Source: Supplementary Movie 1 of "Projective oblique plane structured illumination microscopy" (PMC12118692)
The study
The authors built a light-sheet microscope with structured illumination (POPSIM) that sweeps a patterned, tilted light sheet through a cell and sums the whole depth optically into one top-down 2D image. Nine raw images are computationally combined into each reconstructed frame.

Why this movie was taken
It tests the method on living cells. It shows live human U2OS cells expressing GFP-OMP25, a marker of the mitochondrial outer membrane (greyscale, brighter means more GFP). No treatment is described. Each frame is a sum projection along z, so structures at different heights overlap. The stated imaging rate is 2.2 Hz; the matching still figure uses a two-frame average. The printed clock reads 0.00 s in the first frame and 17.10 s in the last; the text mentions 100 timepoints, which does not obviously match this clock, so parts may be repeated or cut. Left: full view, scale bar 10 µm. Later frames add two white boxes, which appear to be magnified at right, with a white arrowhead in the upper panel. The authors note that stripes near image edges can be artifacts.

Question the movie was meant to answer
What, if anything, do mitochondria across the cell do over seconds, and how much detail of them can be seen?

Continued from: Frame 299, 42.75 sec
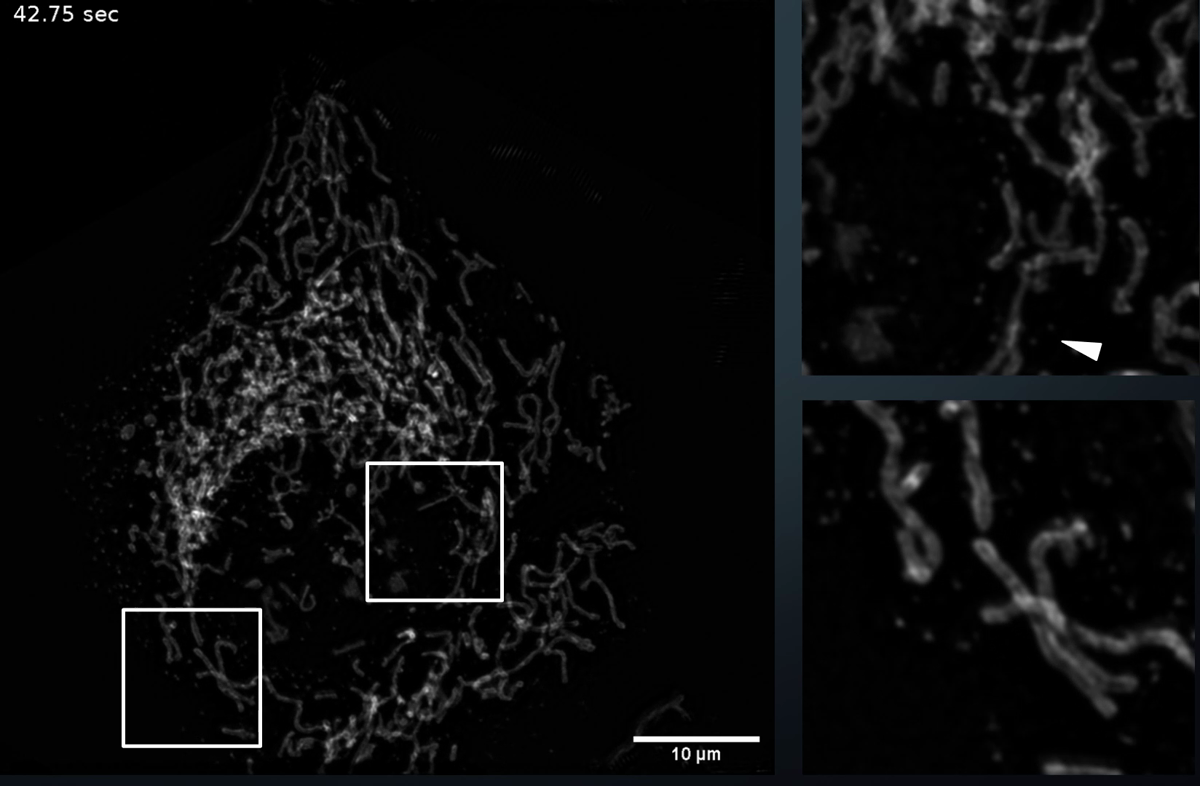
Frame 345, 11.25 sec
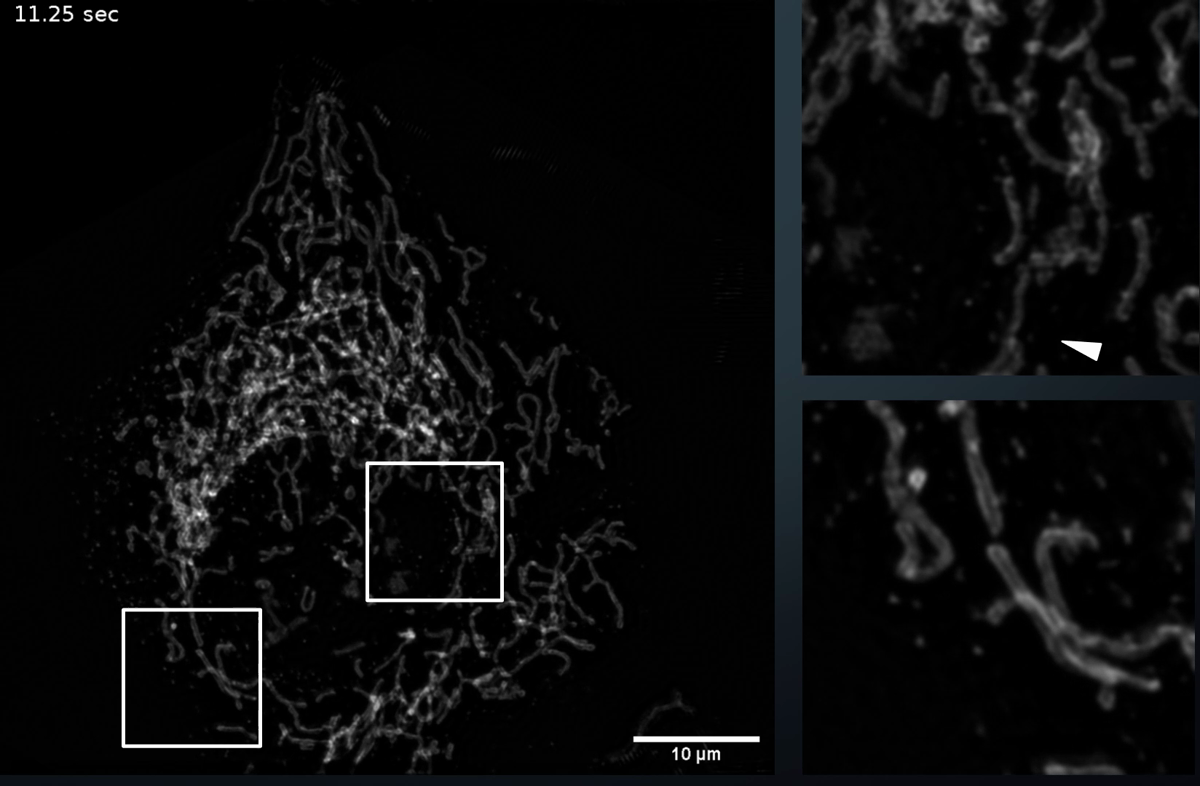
The movie has restarted, so the mitochondrial branch over the nucleus did not retract. The magnified regions replay the same start but run about 2.7 s ahead of the printed clock, and the times here follow them.

At the lower nuclear edge, one mitochondrion probably slides past its neighbours before the contact forms. The stub across the crossing draws in slightly at about 2-4 s, and the bent-out far tip advances roughly 0.4 µm at about 5-7 s. If these are opposite ends of one tubule, motor pulling would explain both. The neighbouring shaft then bows against it at about 10-11 s, leaving the knob.

Upstream, the end-to-end tips shift sideways together by about 0.3-0.4 µm with their gap intact, while the nearby loop stays put; a shared track or tether would fit. The bright body starts as a short rod and becomes a dot by about 5 s, favouring a small mitochondrion, rounding or turning end-on, over an aggregate. It was not motionless, as I had implied.

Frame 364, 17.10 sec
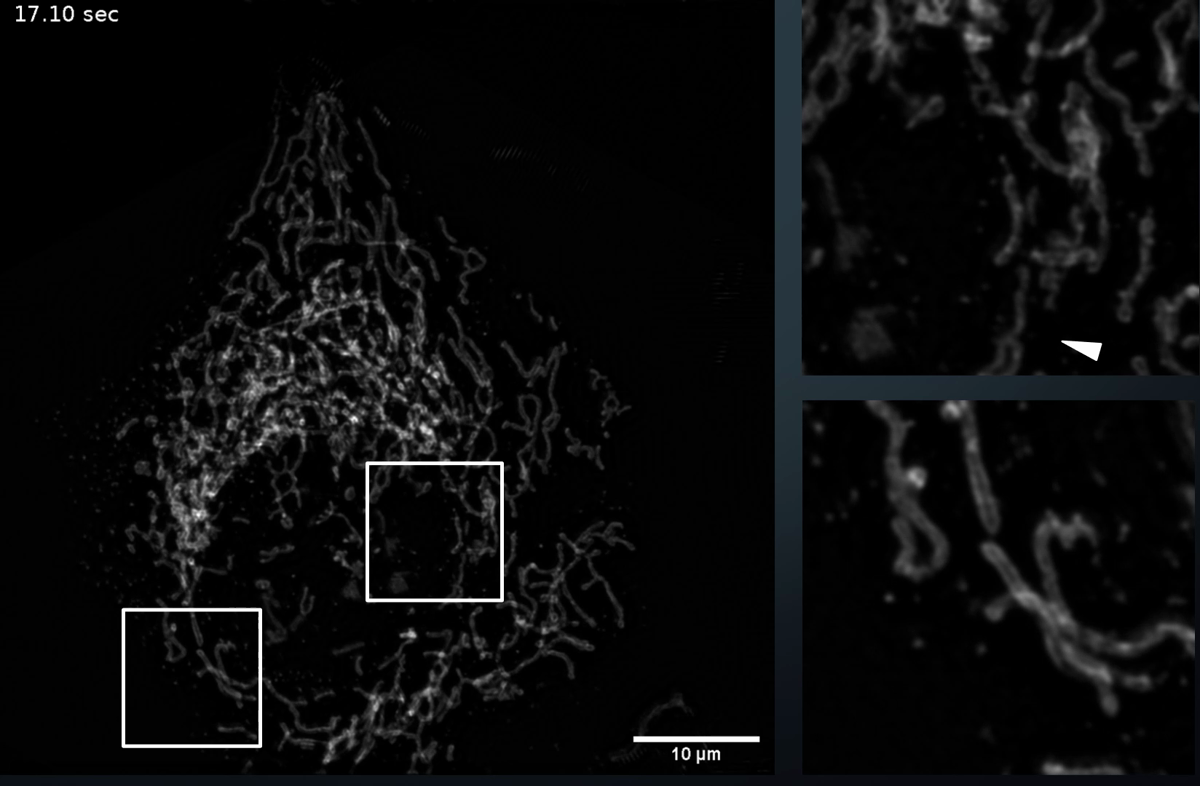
One rim mitochondrion starts its outgrowth here, replayed from the first pass. The gathered cluster opens below its crossbar at about 14-15 s of the recording and extends a faint stub toward the arrowhead, reaching roughly 1.5 µm by the last frame, whose magnified views lie about 2 s ahead of the printed clock. The tip advances at about 0.2 µm/s from the outset, which fits a motor or a growing microtubule tip drawing on an anchored parent, though out-of-plane tilt could hide part of so thin a tube.

At the lower nuclear edge, the bowed shaft is only beginning to peel away. The knob lengthens by perhaps 0.2 µm toward a blunt arm, while its neighbour's tip draws back by about 0.1 µm; so small a shift suggests slipping or elastic recoil but does not establish sliding along a shared track. The nearby hook buckles into an angular crest, while the end-to-end gap persists.

This replay adds no independent events. Over seconds, these mitochondria bend, touch, part and extend thin tubes within a stable cell-wide layout. One rim mitochondrion may have divided early on, but fusion and fission remain unproven.

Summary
This U2OS cell keeps its mitochondria, outlined by GFP-OMP25 on the outer membrane, crowded on one side of the nucleus, strung along the tapering extension and sparser elsewhere. That layout lasts the full 0-43.65 s sequence, which the movie replays, so most mitochondria are probably anchored. Within it, single tubules bend and shift by about a micrometre or less. A U-shaped mitochondrion on the rim abruptly loses the link to one arm at about 3.6 s, a candidate division. The pair over the nucleus bows into an X or loop by 13.5-17.55 s. At the lower nuclear edge, two tubules touch at about 10 s and peel apart between about 18 and 22 s. On the opposite rim, a gathered cluster extends a thin tubule from about 14-15 s to 2.6 µm at 25-26 s; it shortens by about 1 µm by 31 s, then regrows. A second branch appears over the nucleus at about 31 s as a small ring opens, reaches roughly 3.2 µm at 42 s, then recoils by about 0.5 µm. Both protrusions advance at about 0.2 µm/s. Motors, or attachment to growing and shrinking microtubule tips, would explain this, but neither is labelled. Times are those of the recording; in the replays the magnified views run 1-3 s ahead of the printed clock.

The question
Partly answered. Over seconds, mitochondria bend, touch, separate and extend thin tubes while the cell-wide layout holds. The 0.00 and 40.50 s frames show this best: the nuclear branch and the tubule at the arrowhead are absent at first and present later. The magnified lower edge in the frames printed 6.30, 12.60 and 26.55 s shows the tubules before contact, in contact and forked. Detail is good where mitochondria are sparse: paired edges, rounded tips and a gap of half a micrometre or less at 6.30 s. In the perinuclear crowd, summed depth hides individual tubules. Fusion is not demonstrated, the one apparent division is unproven, and one untreated cell cannot show how typical these movements are.

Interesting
1. Thin tubes grow from anchored mitochondria at a nearly constant 0.2 µm/s, and one retracts and regrows. KIF5B can draw such tubules (PMC7478960), and in U2OS cells mitochondria can also follow growing microtubule tips (PMC4538849). Growth and regrowth are clear; the mechanism is open. Image microtubules and EB1, deplete KIF5B or Miro and Cenp-F, and resolve depth to exclude tilt.

2. A U-shaped mitochondrion leaves a separate rod within about a second. The lasting loss of the link is clear in projection; division is a moderate-confidence reading. Co-image Drp1, ER and a matrix marker in 3D.

3. Two tubules touch for several seconds, then part, while end-to-end tips stay apart throughout. Contact may be reversible tethering that rarely leads to fusion. Separation in projection is clear; physical contact is uncertain. Photoactivate a matrix marker in one tubule to test mixing, resolve depth, and compare mitofusin-depleted cells.

